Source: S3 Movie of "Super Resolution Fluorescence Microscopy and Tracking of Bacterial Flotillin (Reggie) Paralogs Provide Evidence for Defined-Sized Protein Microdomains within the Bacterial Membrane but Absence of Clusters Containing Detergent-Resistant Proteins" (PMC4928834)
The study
The authors image membrane proteins in live cells of the rod-shaped bacterium Bacillus subtilis, to measure the size and dynamics of assemblies of its two flotillins, FloA and FloT, and to test how these relate to other membrane proteins.

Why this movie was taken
It is part of the single-colour time-lapse imaging of each flotillin, with a matching movie for FloA-YFP. Cells in late exponential growth express FloT fused to YFP from the original gene locus; the paper reports that the fusion is functional. Cells lie under an agarose pad. Single greyscale panel; brighter means more YFP signal, so bright spots are local concentrations of FloT-YFP. The method is probably laser-excited epifluorescence (515 nm), but the caption does not say. 25 frames, 400 ms apart according to the caption (the main text gives slightly different intervals), played at 6 frames/s. No clock or scale bar is visible in the supplied frames.

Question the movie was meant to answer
Where is FloT-YFP in the cells, and how, if at all, do its signals change position over a few seconds?

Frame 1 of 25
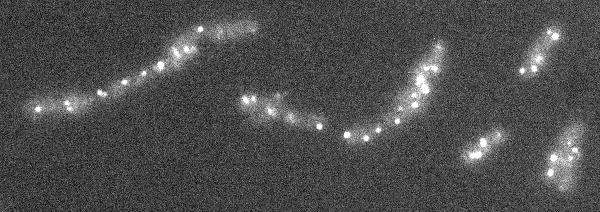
FloT is packed into discrete assemblies in the membrane of these *Bacillus subtilis* cells, which lie as chains and as short, separate rods. From other work, FloT is anchored to the cytoplasmic face of the membrane by a hydrophobic hairpin, and its PHB (SPFH) domain is enough to form large oligomers (PMC4312047). Flotillins have been linked to membrane fluidity, secretion, signalling and cell wall synthesis, though whether they act as scaffolds that gather other proteins or mainly keep the membrane fluid is debated (PMC7360373). Because FloT-YFP is functional and made from its own locus, its abundance should be near natural.

Most cells or chain segments carry several compact FloT foci, spaced along the chains or crowded together, as in the upper half of the central chain, where neighbouring assemblies merge optically. Foci differ in brightness, so they probably contain different numbers of FloT molecules, although focal depth and overlap also contribute. Their true size is likely hidden by the diffraction limit. The faint glow between foci may be dispersed FloT, out-of-focus assemblies or autofluorescence; the end of the left chain shows mostly this glow.

The following seconds test whether assemblies stay anchored, diffuse within the membrane or travel directionally, and whether they persist. A single frame gives their distribution, not their mobility.

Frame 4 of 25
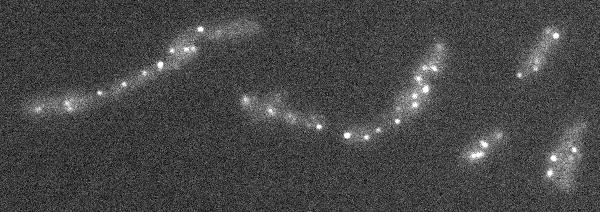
Most FloT assemblies hold their positions over these 1.2 s, so they behave as persistent, slowly moving membrane complexes rather than freely mixing protein. Foci along the lower central chain barely shift, while one in the left chain wobbles back and forth, consistent with locally confined diffusion.

Mobility varies even within one cell: in the upper right rod, the focus nearest the lower pole moves poleward in small successive steps while its neighbour stays put, which argues against drift of the whole cell. Three steps cannot distinguish transport from a chance run of diffusion. In the left chain's crowded segment, foci blur and then resolve again, perhaps through local rearrangement or movement in depth.

Many foci dim, probably mainly through YFP bleaching, and weaker ones fade into the glow; that alone does not show disassembly. With less signal, the bright mass in the central chain resolves into separate foci, supporting optical overlap there rather than one giant assembly.

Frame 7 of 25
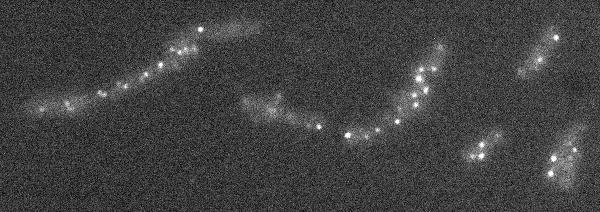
FloT assemblies keep jostling locally without travelling along the cells, as expected of membrane complexes diffusing in small areas. In the short lower rod, two foci that overlapped now stand apart, their separation widening mostly in the first step and then holding. Two optically merged assemblies drifting apart explains this as well as one splitting would.

In the upper right rod, the focus that had moved poleward goes no further and fades at the pole, and its nearest neighbour, steady until now, sinks into the glow. The focus nearer midcell, visible since the first frame, brightens almost in place. It is therefore a separate assembly, not the polar one turning back, and continued transport is not supported.

Bleaching is only part of the dimming: in the upper central chain, several foci weaken or smear for one frame and return almost in place, while close neighbours stay bright. These assemblies probably shifted briefly in depth, entered a dark state of YFP or moved during the exposure. By contrast, foci at that chain's left end sink into the glow, through bleaching, defocus or dispersal.

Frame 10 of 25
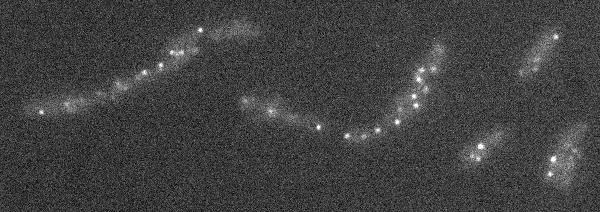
FloT assemblies in the central chain remain in place for another 1.2 s, keeping nearly the same spacing, so slow, confined movement within the membrane still fits best. Several neighbouring foci there weaken together in the third frame of this interval and sharpen again in the next, as does the upper polar focus of the upper right rod. Such shared, brief dimming points to a slight focus change more than to assemblies dissolving and re-forming, although some foci stay bright.

The left chain is livelier: a mid-chain focus fades for two frames and returns in almost the same place, probably the same assembly, while the crowded row near its upper end blurs and resolves into a tighter group. Reappearing foci at the central chain's left end make lasting dispersal there less likely.

Other losses persist so far: one focus in the short lower rod shifts slightly, dims in the first step and stays weaker. In the lower right cell, the upper right-hand focus holds for one frame, then drops abruptly in the frame of shared dimming and recovers only a little. Because it does not sharpen again with the others, bleaching, YFP dark states or its own movement in depth probably add to the focus change.

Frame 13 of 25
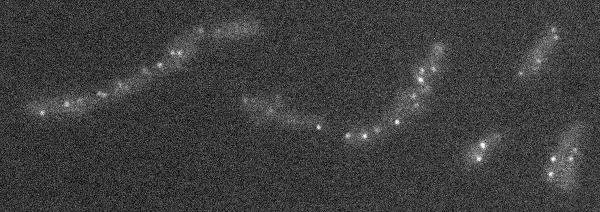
FloT assemblies stay confined, but several that seemed lost are visible again, so membrane complexes here can drop out of view without being destroyed. In the lower right cell, foci return on the right side, the upper one peaking in the third frame of this interval before weakening. In the short lower rod, two weak foci blur and give way to one compact, brighter focus where one of them had been. Bleached YFP does not normally recover, so movement in depth or around the cell's curved surface, or reversible dark states, which are known for YFP (PMC4571581), are likelier, although different assemblies may have arrived.

In the upper right rod, a lower polar focus brightens and then fades. The upper polar focus dims in the last frame, and a weaker one shows again beside it, near where one had been visible in several earlier frames. Two neighbouring assemblies changing in visibility explain this better than one splitting.

In the left chain, the bright focus at the junction with the glowing end segment, steady until now, falls to less than half its strength without moving. In the central chain, two neighbouring foci fade almost in place while one just above stays bright. Bleaching, dark states or local changes in depth fit better than a whole-field focus shift.

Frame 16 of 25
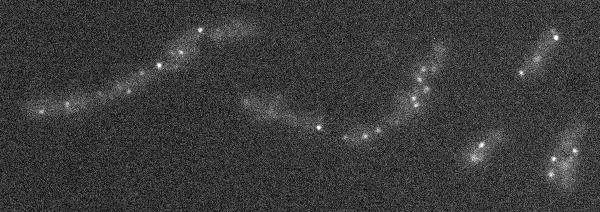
FloT assemblies mostly keep to their neighbourhoods, so what changes here is mainly their visibility. In the upper central chain, a blurred patch sharpens into a focus within one frame and stays put. A weak focus below it brightens at the same time, and its neighbour only in the last frame, ending slightly closer together. Lower down, a bright focus fades over successive frames without travelling, as expected of bleaching, whereas the focus at the end of the left segment, facing the gap, dips for one frame and regains its strength in the same spot.

In the upper right rod, the lower polar focus vanishes for one frame, returns in place and then brightens with the upper polar one. Movement in depth and reversible dark states of YFP both fit; recruitment of more FloT cannot be excluded. In the short lower rod, the lower compact focus spreads into glow while its neighbour stays sharp.

One assembly does move. In the left chain, a mid-chain focus steps sideways by about one focus width to the rod's long edge, hardly changing its position along the chain. Linked back to the first frame, it began near the opposite edge, so it has probably migrated around the circumference, although a second focus nearby leaves its identity uncertain. Farther up, a close pair alternates in brightness while each member holds its place.

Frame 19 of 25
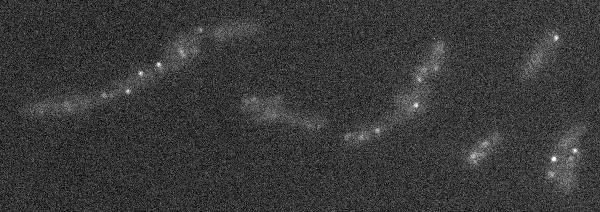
FloT assemblies again keep their places while switching in and out of view one by one, so most of the change is in detectable signal, not transport. In the lower right cell, the right-hand focus disappears for one frame and returns to within a small fraction of its own width, while its left-hand neighbours stay bright. An assembly moving in depth would be expected to shift sideways too, so YFP dark states are the likelier cause. After bleaching, perhaps few YFPs still fluoresce per assembly, making each on-off change more obvious: several immobile foci that were steady at the start now fluctuate strongly between frames.

In the upper right rod, the lower polar focus weakens, faintly reappears slightly farther across the pole and is lost again, whereas the upper polar one persists.

In the upper central chain, a close trio becomes one brighter focus within a single step. Because the survivor sits where its lowest member was, loss of the other two explains this at least as well as fusion. At the end of the left segment, the gap-facing focus dims and then drops almost to nothing in the last step, without having moved. Mid-chain foci in the left chain strengthen, the one at the rod's edge staying there.

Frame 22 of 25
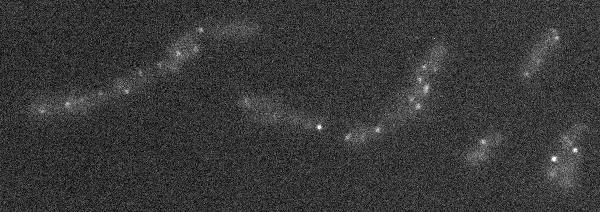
FloT assemblies become visible again inside established neighbourhoods, and none travels along a cell. In the upper central chain, several foci emerge one after another around one that stays put. This weakens the fusion reading of the earlier trio and favours temporary loss from view. One of the new foci looks elongated by the end, as two overlapping assemblies or movement during the exposure would produce.

At the end of the central chain's left segment, facing the gap, the focus that had just been lost comes back: faint in the first frame, then sharply brighter within one 400 ms step, at the same point as before. Bleaching cannot cause such a gain. So exact a return makes the same anchored assembly, with its YFPs leaving a dark state or re-entering focus, likelier than FloT gathering anew; new synthesis is too slow.

In the left chain, one bright focus drops to a faint trace in the last step while foci near its lower end strengthen. In the upper right rod, a weak lower polar focus is visible again, but more than one focus width across the pole from where it was bright earlier, while the upper polar focus has not shifted. Either this assembly has slid around the pole or a different one has appeared.

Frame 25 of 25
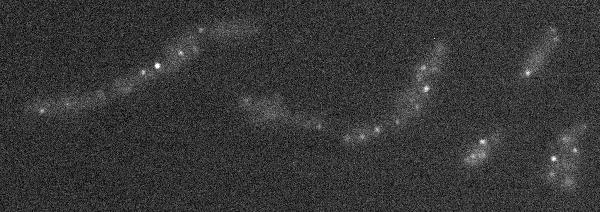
FloT assemblies end the movie much as they began, most of them confined to local membrane neighbourhoods while their signals rise and fall independently. In the lower right cell, the left focus dims for one frame and recovers, then its right-hand neighbour dims and partly recovers, both in place, while a weak focus emerges toward the cell's upper end. This out-of-step behaviour argues against a shared focus or illumination change and fits YFP dark states or local depth movement. In the upper right rod, the lower polar focus strengthens at its new place across the pole while the upper pair fades.

In the left chain, the bright focus that had just sunk to a trace recovers within one step, close to its old position, and ends as the brightest in the chain. The gap-facing focus of the central chain falls sharply in the next step and stays weaker, again without moving.

Over about 9.6 s, FloT mobility differs between assemblies. Foci at the left chain's junction, at the gap-facing end and in the lower right cell stay fixed within measuring error, whereas others wander, and one in the left chain probably crossed most of the rod's width. No focus travels far along a cell, so confined diffusion fits most of them better than transport. Intermittent visibility leaves fusion, splitting and assembly lifetime unresolved.

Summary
FloT gathers into discrete assemblies in the *B. subtilis* membrane that mostly stay local while their detectable signal changes. At 0 s most cells or chain segments hold several foci, some overlapping optically. By 2.4 s many have dimmed, probably mainly through YFP bleaching, and crowded groups in the central chain resolve into separate foci. Some foci shift slightly, and two overlapping ones in the short lower rod move apart. From about 2.4 to 9.6 s, foci fade and reappear, often while close neighbours stay bright. Several return to exactly their old place, for example the gap-facing focus of the central chain, lost at 7.2 s and bright again by 8 s. Bleaching cannot cause such gains. YFP dark states, known from single-molecule work (PMC4571581), in assemblies with few fluorescent YFPs left fit best; depth movement may contribute, and arrival of other assemblies remains possible. From other work, FloT oligomerises at the cytoplasmic face of the membrane (PMC4312047); large complexes in a crowded membrane would be expected to diffuse slowly. The movie does not show FloT's function.

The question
The movie answers this partly. FloT-YFP location is clear: compact foci occur along chains and rods, including near poles, over a faint glow (frame 1). Their movement is mostly small and local, but differs between foci. Those at the left chain's junction, the gap-facing end and two in the lower right cell do not move measurably in 9.6 s, even when they blink. Others wander by a focus width or so. Two go farther: a mid-chain focus in the left chain probably crosses most of the rod's width by frame 16 (6 s) and stays at that edge, and the upper right rod's lower polar focus steps poleward by frame 4 and, if it is the same assembly, shifts across the pole between frames 16 and 20. No focus travels far along a cell. Intermittent visibility, 400 ms sampling and possible fast motion around the circumference limit linking of identities, so diffusion rates, fusion, splitting and lifetimes remain unresolved.

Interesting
1. Foci that do not move also blink, and more strongly as the movie proceeds (right-hand focus of the lower right cell: lost in frame 17, back in place in frame 18). This suggests anchored assemblies whose last fluorescent YFPs switch on and off. Confidence in the recurrence is high, in the cause moderate, because the brightest early signals are clipped. Test with a photostable HaloTag dye, faster 3D tracking and fixed-cell blinking controls.

2. The left chain's mid-chain focus moves around the rod rather than along it. If the rod is about 0.9 µm wide, this would be near 0.1 µm/s, similar to MreB patches that circle the rod at about 93 nm/s (PMC7360373), but a random walk could also do it. Confidence in the movement is moderate, in any link to MreB very low. Test by imaging FloT with MreB under TIRF and comparing many tracks with simulated diffusion.

3. The left chain's end segment shows mostly glow throughout, while one focus beside it stays fixed at the apparent cell junction from frame 1 to 25, flickering and dimmer. That segment may contain less or less-assembled FloT, or lie out of focus; the focus may be held at a septum or new pole. In other work, 26% of FloT foci lay at septal or polar membrane, which was put down to random movement (PMC3551649), so its position may be chance, though its immobility favours holding. Confidence in the immobility is high, in its cause low. Test with z-stacks, a membrane stain and FtsZ across many junctions, against randomised positions.

